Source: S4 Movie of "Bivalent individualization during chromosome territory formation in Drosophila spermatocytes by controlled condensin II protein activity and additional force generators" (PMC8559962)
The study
The authors film living Drosophila melanogaster spermatocytes with fluorescent chromosome markers to study how chromosomes are arranged in the nucleus before the first meiotic division (M I), and test the role of condensin II proteins, including Cap-H2.

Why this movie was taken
It shows M I in a Cap-H2cc3/Df male, which carries a presumed null Cap-H2 allele over a deficiency removing the gene; controls were filmed separately. Green: Cenp-A/Cid-EGFP, marking centromeres. Magenta: His2Av-mRFP, marking chromatin, with weak diffuse signal throughout the nucleus before division; overlap looks white. Single panel, maximum intensity projection of a confocal stack (46 planes, 0.5 µm apart), stacks nominally every 45 s. The clock (min:sec) counts from the start of the movie and runs from 0:00 to 47:34. Scale bar 3 µm. Lateral drift was corrected by tracking the strongest centromere signal for part of the movie, so black borders can shift. The paper's methods say His2Av-mRFP display settings were adjusted over time, so do not compare magenta brightness between frames.

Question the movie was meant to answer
How do chromatin and centromeres behave during M I in a spermatocyte lacking Cap-H2 function?

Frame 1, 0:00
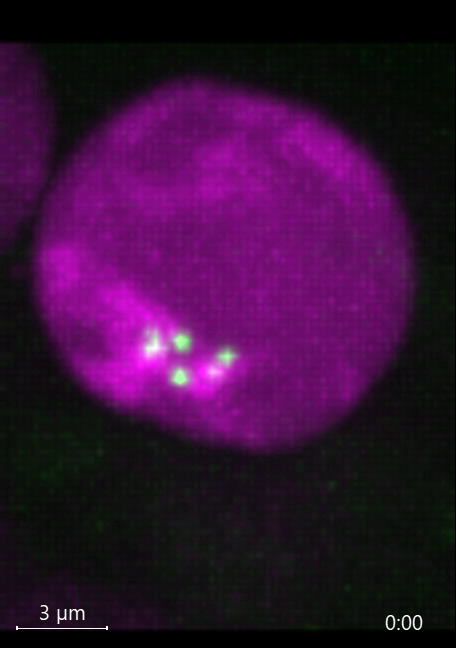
This is a primary spermatocyte before M I, its nucleus still intact: diffuse His2Av fills a round volume about 12 µm across, and no compact chromosomes or spindle-driven movement can be inferred yet. Male flies pair homologs without crossovers or a synaptonemal complex. From other work, dedicated conjunction proteins hold the four bivalents (X-Y, 2, 3 and the tiny 4) together until anaphase I. Normally the large bivalents occupy separate territories against the nuclear envelope, then condense, attach homologous centromeres to opposite poles, and segregate. Each homolog's two sister centromeres act as one unit, so up to eight centromere units can be expected.

Condensin II compacts chromosomes along their length and is known to help separate territories. This cell lacks functional Cap-H2, so the test is whether its bivalents can individualize, biorient and part cleanly.

Here the Cenp-A foci, about five or six resolvable, gather within roughly 3 µm on one side of the nucleus, beside and within the strongest His2Av chromatin; fainter chromatin lies elsewhere near the periphery. Centromeres of different bivalents are therefore probably neighbours, consistent with poor territory separation. The projection hides depth, however, and one frame cannot show whether these chromosomes are physically connected.

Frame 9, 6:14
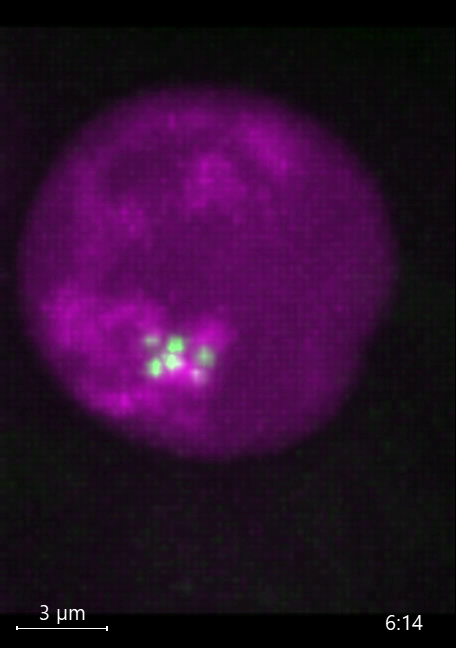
The spermatocyte is still in prophase of M I, with its centromeres shuffling inside one shared neighbourhood rather than moving apart into separate bivalent territories. About six Cenp-A foci remain resolvable. Over six minutes they trade relative positions by up to roughly a micrometre, two of them briefly merge and resolve again, and the group draws in from about 3 to just over 2 µm across. Since projection and slight rotation alter apparent spacing, this tightening is tentative.

The nucleus keeps its diameter and its diffuse His2Av, with a sharp boundary, so the envelope probably still keeps spindle microtubules from the kinetochores. The jostling therefore more likely reflects chromatin motion and early condensation, or forces passed through the envelope, than spindle capture.

Chromatin looks somewhat patchier, both around the centromeres and on the far side of the nucleus, perhaps the start of condensation. No discrete bivalents have formed. Persistent grouping fits poor individualization without Cap-H2, but does not prove physical linkage.

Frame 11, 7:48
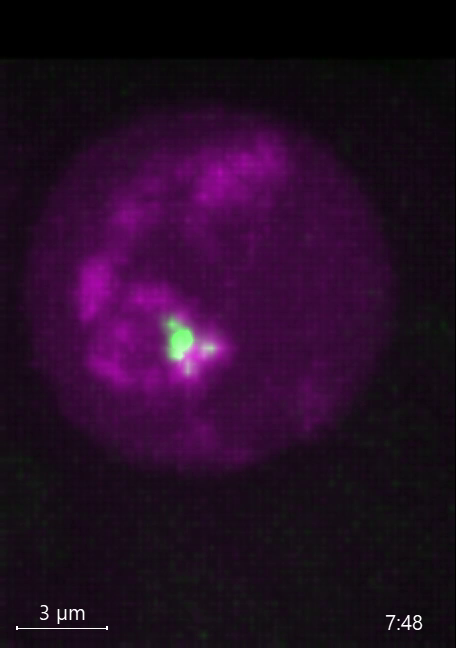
The spermatocyte is condensing its chromosomes as its nuclear barrier begins to give way, and its clustered centromeres are drawn closer together. From 6:14 to 7:48 diffuse nuclear His2Av, measured above the cytoplasm, falls by almost half while the chromatin and cytoplasm hardly change, so unbound histone is probably leaking out. In fly spermatocytes sudden loss of this signal marks nuclear envelope breakdown (PMC5957430). It still ends at a sharp round boundary, so the envelope has not dispersed.

His2Av resolves into denser clumps, and chromatin that bordered the envelope now lies inside it with a clear gap. Compaction without Cap-H2 probably relies on other activities such as condensin I, but the clumps remain an irregular arc rather than separate bivalents.

The centromeres change mainly in the last 45 seconds or so. Six Cenp-A foci are still resolvable until then; afterwards, the brightest collapse into one lobed mass, with two weaker foci nearby inside dense chromatin. The group also shifts about a micrometre toward the nuclear centre. Condensing chromatin is the likelier pull, because in control cells microtubules stay out of the nucleus for the first three to five minutes after breakdown (PMC5957430); overlap in projection could also mimic fusion.

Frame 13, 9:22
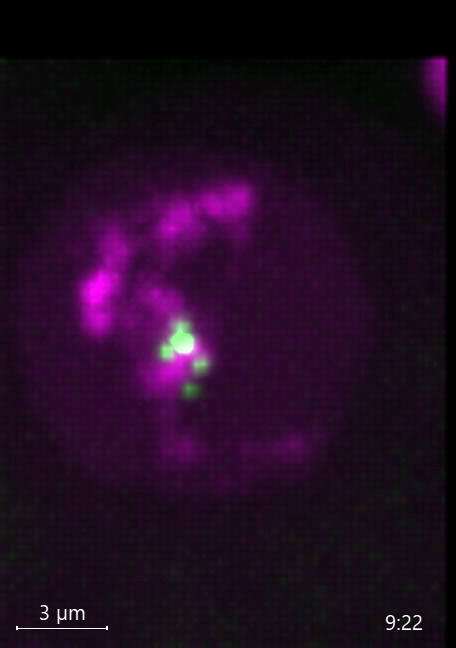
The spermatocyte is moving from prophase toward prometaphase I: its chromosomes are condensing fast while the nucleus seems to lose its barrier. Within single frames, diffuse His2Av falls relative to chromatin and its round boundary fades, as expected if unbound histone escapes through a permeabilized envelope, although display changes could add to this.

Loose chromatin draws into thick rods and blocks, and a patch beside the centromeres retracts into the chromatin around them. The larger blocks carry no visible Cenp-A and lie up to about 5 µm from the centromeres. They are probably arms of chromosomes whose centromeres share this cluster, rather than complete individualized bivalents.

One bright Cenp-A focus now has four weaker satellites, spread over about 2 µm, so the earlier "collapse" was at least partly overlap. The bright focus may still contain several centromeres. The cluster sits closer to the nuclear centre, but shows no clear poleward separation, so biorientation has not begun visibly.

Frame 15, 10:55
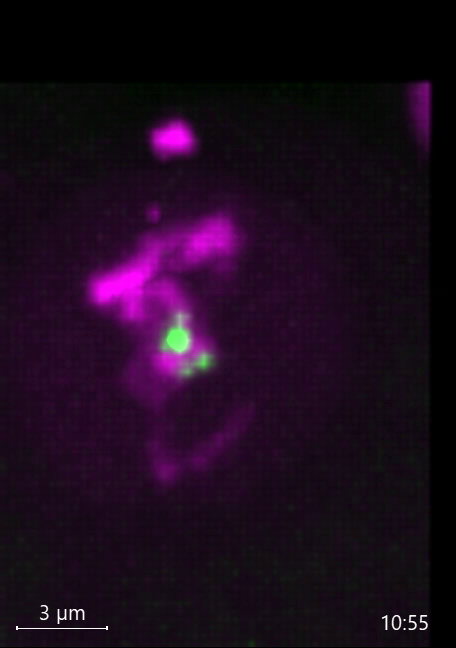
The spermatocyte is pulling its chromatin into a single connected structure, as expected around nuclear opening, while its centromeres stay clustered. The two large arm blocks swing toward each other and become a nearly continuous band, and the farther one ends about 1 µm closer to the centromeres. On the opposite side, thin strands sharpen into a V that seems to join the centromere chromatin, so the arms probably radiate from one shared hub. Condensation most likely draws them in, since in control cells microtubules only begin to appear inside the nucleus three to five minutes after breakdown (PMC5957430); projection leaves true linkage unproven.

The Cenp-A foci keep rearranging within about 2 µm: two strong foci lie side by side midway, then one dominates again. No sustained poleward stretching appears, so biorientation is still not evident. Diffuse His2Av has dropped below a tenth of the chromatin signal, yet it still ends at a clear disc about 11 µm across. Soluble histone has therefore mostly escaped while a remnant envelope persists, as known for these cells, whose lateral envelope survives through M I (PMC5957430).

A compact His2Av body without visible Cenp-A appears near the former nuclear edge and shifts about 3 µm in 46 seconds. With no visible path from these chromosomes, it is probably extraneous chromatin entering the imaged volume, though a detached fragment cannot be excluded.

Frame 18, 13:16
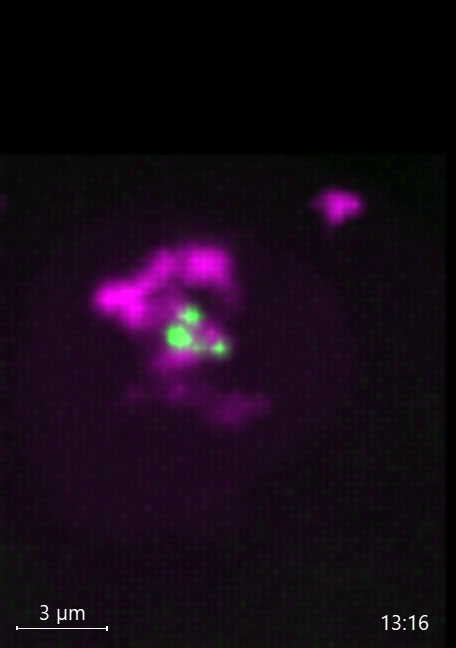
The spermatocyte is reeling its chromosome arms in toward the shared centromere cluster, so its chromatin is compacting as one assembly rather than dividing into separate bivalents. The thin strands of the V shorten first: their tip draws in from about 4.5 to 3.4 µm from the brightest centromere within 47 seconds, then largely stalls as the strands thicken. The arm band follows more gradually, its far block approaching from about 4 to 2.6 µm. Continued condensation is the likeliest cause, though microtubule forces could contribute.

The brightest Cenp-A mass elongates and then resolves into two foci about 0.8 µm apart, supporting the idea that it held several centromeres. With a third focus nearby, the group still spans under 2 µm and shows no sustained poleward stretch.

The last diffuse His2Av stays faintly confined to the disc, so a remnant envelope probably still encloses the chromosomes. In fly spermatocytes, membranes are known to surround the spindle region (PMC5004606). The compact His2Av body jumps about 6 µm while staying outside this disc, strengthening the case that it is extraneous.

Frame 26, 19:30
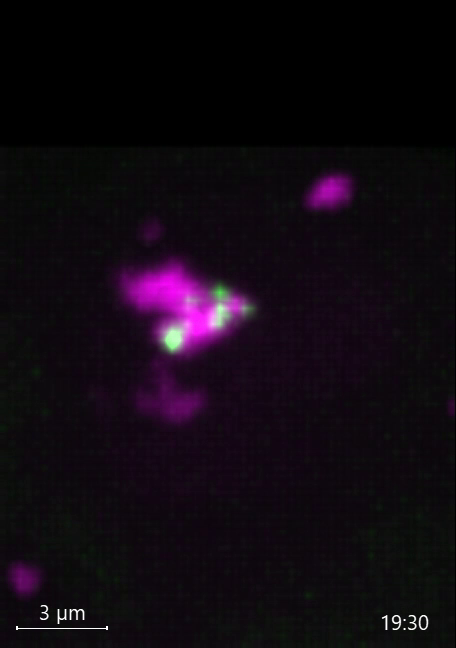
The spermatocyte has packed most of its chromatin into one compact mass, and its centromeres now begin to spread, probably as spindle microtubules engage kinetochores in prometaphase I. In control cells the first kinetochore jumps come about five minutes after breakdown (PMC5957430), so the timing fits. The arm band first curls around the centromeres as a ring, closing in markedly by about 16:20, then reshapes into a blunt wedge without resolving into separate bivalents.

The two strongest Cenp-A foci move apart to about 1.3 µm by 15:36, approach to 0.9 µm at 16:23, then part again, as expected of unstable attachments, though rotation could mimic this. From 17:09 the weaker foci collect on the side away from the brightest one; the farthest lies about 2.6 µm from it, versus 1.4 µm at the start. Chromatin spans this gap, so the centromeres may be pulled while still joined, but stable biorientation is unproven.

The outlying strand shortens from roughly 4 to 2 µm and keeps a faint thread to the mass, suggesting a condensing, tethered arm. From 14:49 the faint diffuse His2Av loses its round outline and becomes lobed, so the envelope remnant is probably being reshaped around the forming spindle. More Cenp-A-negative bodies come and go, favouring an extraneous origin.

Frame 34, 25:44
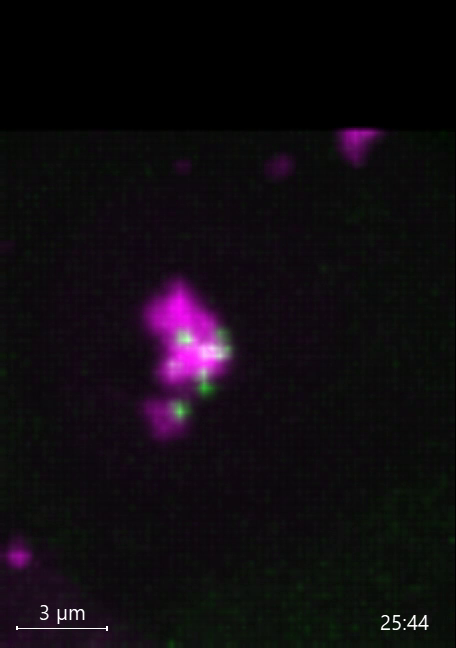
The spermatocyte's kinetochores now appear to be under spindle force, yet the chromosomes still do not part. From 20:17 Cenp-A foci project beyond the chromatin, first one and by 22:37 four around its edge, as expected when microtubules pull centromeres ahead of their arms. About seven foci are then resolvable, close to the eight units expected, so the brightest mass did hold more than one. They spread in several directions rather than into two opposed groups. By 24:57 most have returned to the chromatin, which suggests unstable or conflicting attachments.

One focus keeps going: between 22:37 and 24:57 it closes from almost 2 µm to about 0.6 µm from the centre of the outlying chromatin, and remains there. That chromatin, compacting from roughly 2.2 to 1.4 µm wide, may therefore carry its own centromere rather than being only a tethered arm, although overlap in depth could mimic this. The main mass reshapes but stays undivided, so anaphase has not visibly begun.

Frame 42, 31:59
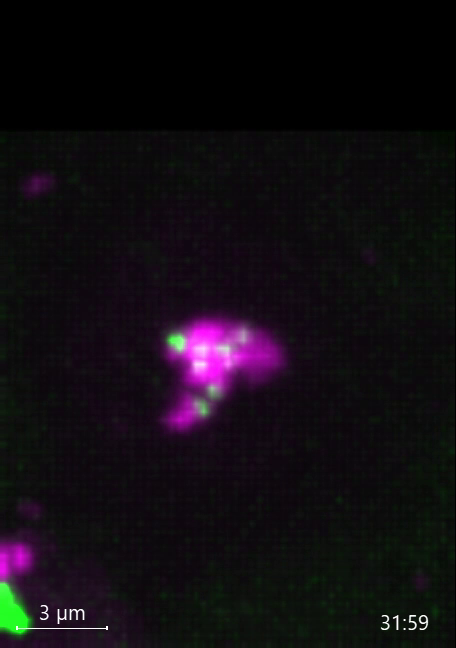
The spermatocyte packs its chromatin tightly and holds its centromeres in a semi-stable arrangement for several minutes, then the mass is reshaped, probably by spindle forces acting against chromosomes that remain connected. Between 25:44 and 28:05 the whole assembly, outlying chromatin included, shortens from about 5.5 to 4.5 µm. From 26:31 to 31:12 the brightest Cenp-A focus stays on one flank of the mass and the weaker ones opposite. By 31:59 it projects beyond the chromatin, while the gap to the far focus grows from about 1.7 to 2.3 µm. This could be the start of poleward movement, but central foci remain between them, the assembly lengthens only slightly and it stays undivided, so anaphase is not established.

Opposite the bright focus, a lobe without visible Cenp-A extends about 1 µm beyond the centromeres. Kinetochore pulling would put centromeres in front, so this is more likely arm chromatin being displaced or reshaped, or rotating into view.

The outlying chromatin keeps its focus as it narrows into a tail, supporting its own centromere. A second focus closes from 1.2 to about 0.7 µm and then holds, bridging tail and mass. They may be homologous centromeres, but the close link also fits entanglement.

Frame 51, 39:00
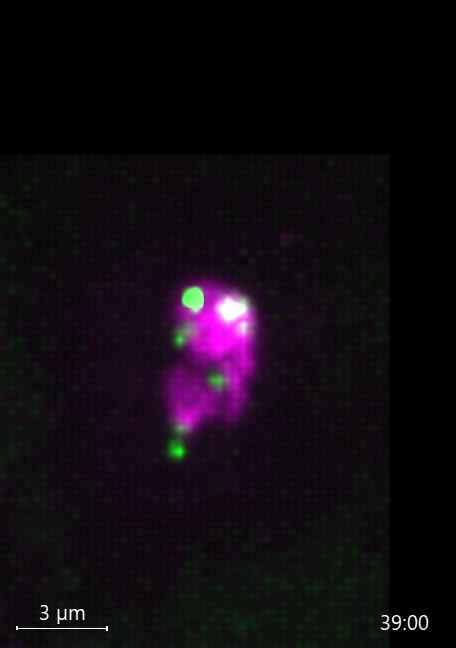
The spermatocyte has probably entered anaphase I, with spindle forces stretching its chromatin without separating it. From 32:45 to 35:53 the tail chromatin retracts behind its leading centromere, which then projects ahead, as expected under kinetochore pulling. The distance from this focus to the main centromere group then grows quickly, from about 3 µm at 35:53 to 5 µm at 39:00. This new axis runs along the tail, so the widening at 31:59 was probably not the start of segregation.

His2Av forms a dense mass at the opposite end, joined by several strands to the leading chromatin. Such a bridge fits entanglement left unresolved without Cap-H2, although projection can hide gaps.

Most Cenp-A stays at the dense end, suggesting unequal segregation. The paired tail foci separate from 0.7 to about 2.7 µm; the trailing one lags midway, consistent with homologs parting or a conflicting attachment. From 36:39 the leading focus itself becomes two, 0.5 to 0.8 µm apart, either strained sister centromeres or centromeres of two chromosomes. The bright flank focus stays just outside the dense mass with hardly any chromatin and elongates at 39:00. A large Cenp-A-channel body also appears then; it adds about half again to the total signal in one frame while the known foci stay in place, so it is probably extraneous.

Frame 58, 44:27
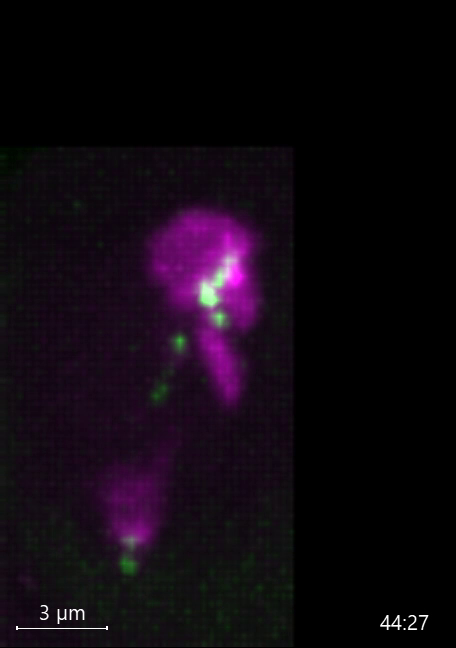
The spermatocyte is carrying out a visible but highly unequal anaphase I. The leading centromere stays about 5 µm from the main Cenp-A cluster until 39:47, moves fast between 40:33 and 42:07, and levels off near 9.3 µm by 43:41. Its chromatin, only about 15% of the His2Av signal and at first V-shaped like two trailing arms, breaks clear by 41:20 but for a faint wisp. One large chromosome probably left, although two Cenp-A foci still lead it.

The lagging partner centromere instead draws back to within 1 µm of the cluster, with a chromatin rod trailing toward the departing chromosome. This supports homologs parting to opposite poles. The bright flank focus resolves by 39:47 into two weaker foci with almost no His2Av, which separate to about 1.9 µm along a faint thread. They are probably the tiny fourth chromosomes, whose chromatin is hard to see with His2Av (PMC6538143) and which can stay bridged in Cap-H2 mutants (PMC2562520).

Most chromatin and Cenp-A remain together, suggesting that the other large bivalents did not disjoin. There the cluster stretches into a row of foci on the inner side and flank of the chromatin, while a dome without visible Cenp-A lies poleward of them. This fits centromeres held back or pulled against entangled arms. The large body seen at 39:00 is gone by 39:47.

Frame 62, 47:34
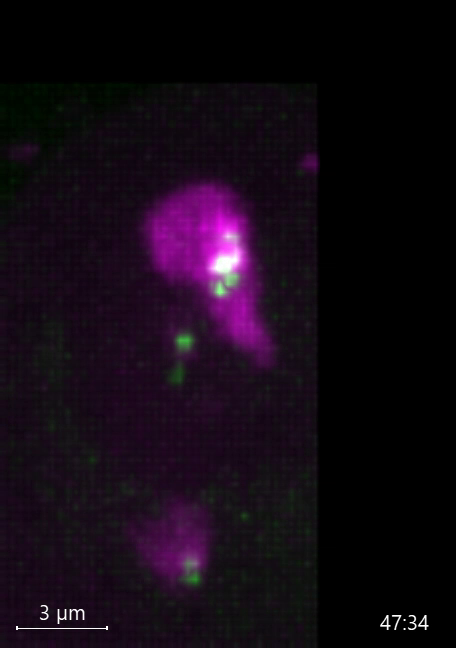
The spermatocyte finishes the recording in late anaphase I with its chromatin grossly unequally divided. Poleward movement has slowed: the leading centromere gains only about 1 µm on the main cluster in three minutes, reaching roughly 10.5 µm. Its chromatin loses the trailing wisp by 46:01 and rounds up, so no visible link remains. Its two foci persist 0.5 to 0.8 µm apart. Sister centromeres normally show as one dot through M I, splitting only briefly and by up to about 0.55 µm (PMC5957430), so these are either abnormally parted sisters or the centromeres of two chromosomes.

The former partner centromere merges into the main cluster, while its probable arm swings away from the departed chromosome and becomes a tail of the undivided mass.

The two weak foci close steadily from about 1.9 to 1.2 µm as both chromatin masses draw farther from them. This weakens the reading that they are segregating; they are probably fourth chromosomes stranded mid-spindle, perhaps still linked, though rotation could contribute.

Overall, without Cap-H2 chromosomes condense and kinetochores pull, yet most bivalents apparently never individualize, consistent with persistent entanglement. The recording ends before visible nuclear reformation or cytokinesis.

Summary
In male meiosis I, conjunction proteins hold homologs together without crossovers. Chromosomes condense as separate bivalents, and kinetochores pull homologous centromeres to opposite poles. This spermatocyte lacks Cap-H2, and its centromeres share one neighbourhood within an intact nucleus from 0:00. From about 7:00 diffuse His2Av drops while chromatin clumps, marking the start of nuclear breakdown, but a faint disc persists for minutes, so a remnant envelope probably remains. The arms then draw in toward the clustered centromeres, forming one main mass with an outlying strand by 19:30.

Kinetochores probably engage the spindle from about 15:00 to 17:00. Around 22:37 Cenp-A foci project beyond the chromatin in several directions, but most fall back. After a tightly packed, semi-stable period, one centromere pulls away along the tail from about 35:53, is joined to the mass by strands at 39:00, and breaks clear by 41:20 except for a wisp that is gone by 46:01. At 47:34 a small chromatin body, with roughly an eighth of the His2Av signal, lies about 10.5 µm from a main mass holding most chromatin and Cenp-A. Microtubules are unlabelled, so spindle forces are inferred.

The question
Without Cap-H2 function, chromatin still condenses but forms an irregular, connected assembly (9:22, 19:30) in which separate bivalents never become clear. Centromeres stay clustered, then make apparently unstable movements (19:30 to 31:59) without resolving into two opposed groups. Anaphase stretches chromatin into strands (39:00) and ends grossly unequal (47:34), with two weak Cenp-A foci stranded between the masses.

The authors' control cell (S3 Movie) differs at each step: chromatin starts in separate territories, condenses into distinct bivalents with homologous centromeres at opposite ends, and splits into two similar groups led by their centromeres. A Cap-D3 mutant cell (S5 Movie) also forms one mass and divides very unequally. The time from breakdown to anaphase is about half an hour in all three, so the defect is in chromosome separation rather than timing. The movie answers the descriptive question clearly for this one cell. It answers the cause only partly: entanglement fits the bridges and the undivided mass, and Cap-H2 mutants are known to bridge both homologs and heterologs (PMC2562520), but projection hides depth, physical links were not tested, and more cells are needed.

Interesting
First, one chromosome leaves while its probable partner centromere recoils into the main cluster (39:00 to 47:34). One bivalent may have disjoined, with the partner's arms still caught. Two Cenp-A foci, 0.5 to 0.8 µm apart for ten minutes, lead the departing chromatin, so parted sisters or a second chromosome are also possible. I am moderately confident that at least one large chromosome left; chromosome-specific live tags or FISH after filming would identify both.

Second, the bright focus that sat on the flank of the mass resolves at about 39:47 into two weak foci with almost no His2Av, which separate to about 1.9 µm, then close to 1.2 µm by 47:34. They may be fourth chromosomes held by a persistent link, or centromeres stretched from larger chromosomes. My confidence is low to moderate. A fourth-chromosome tag would identify them, and laser cutting between them would test for a tether.

Third, the main mass's centromeres lie on its inner side and flank, behind a dome of chromatin, whereas those of the departed chromosome, and those in the control, lead toward the pole. Kinetochores may be pulled toward the far pole, or both ways, against entangled arms; or the mass may move without kinetochore pulling, as chromosomes can when kinetochores are disabled (PMC5957430). The geometry is fairly clear, the cause uncertain. Imaging tubulin with a kinetochore marker, and cutting kinetochore fibres, would test this.

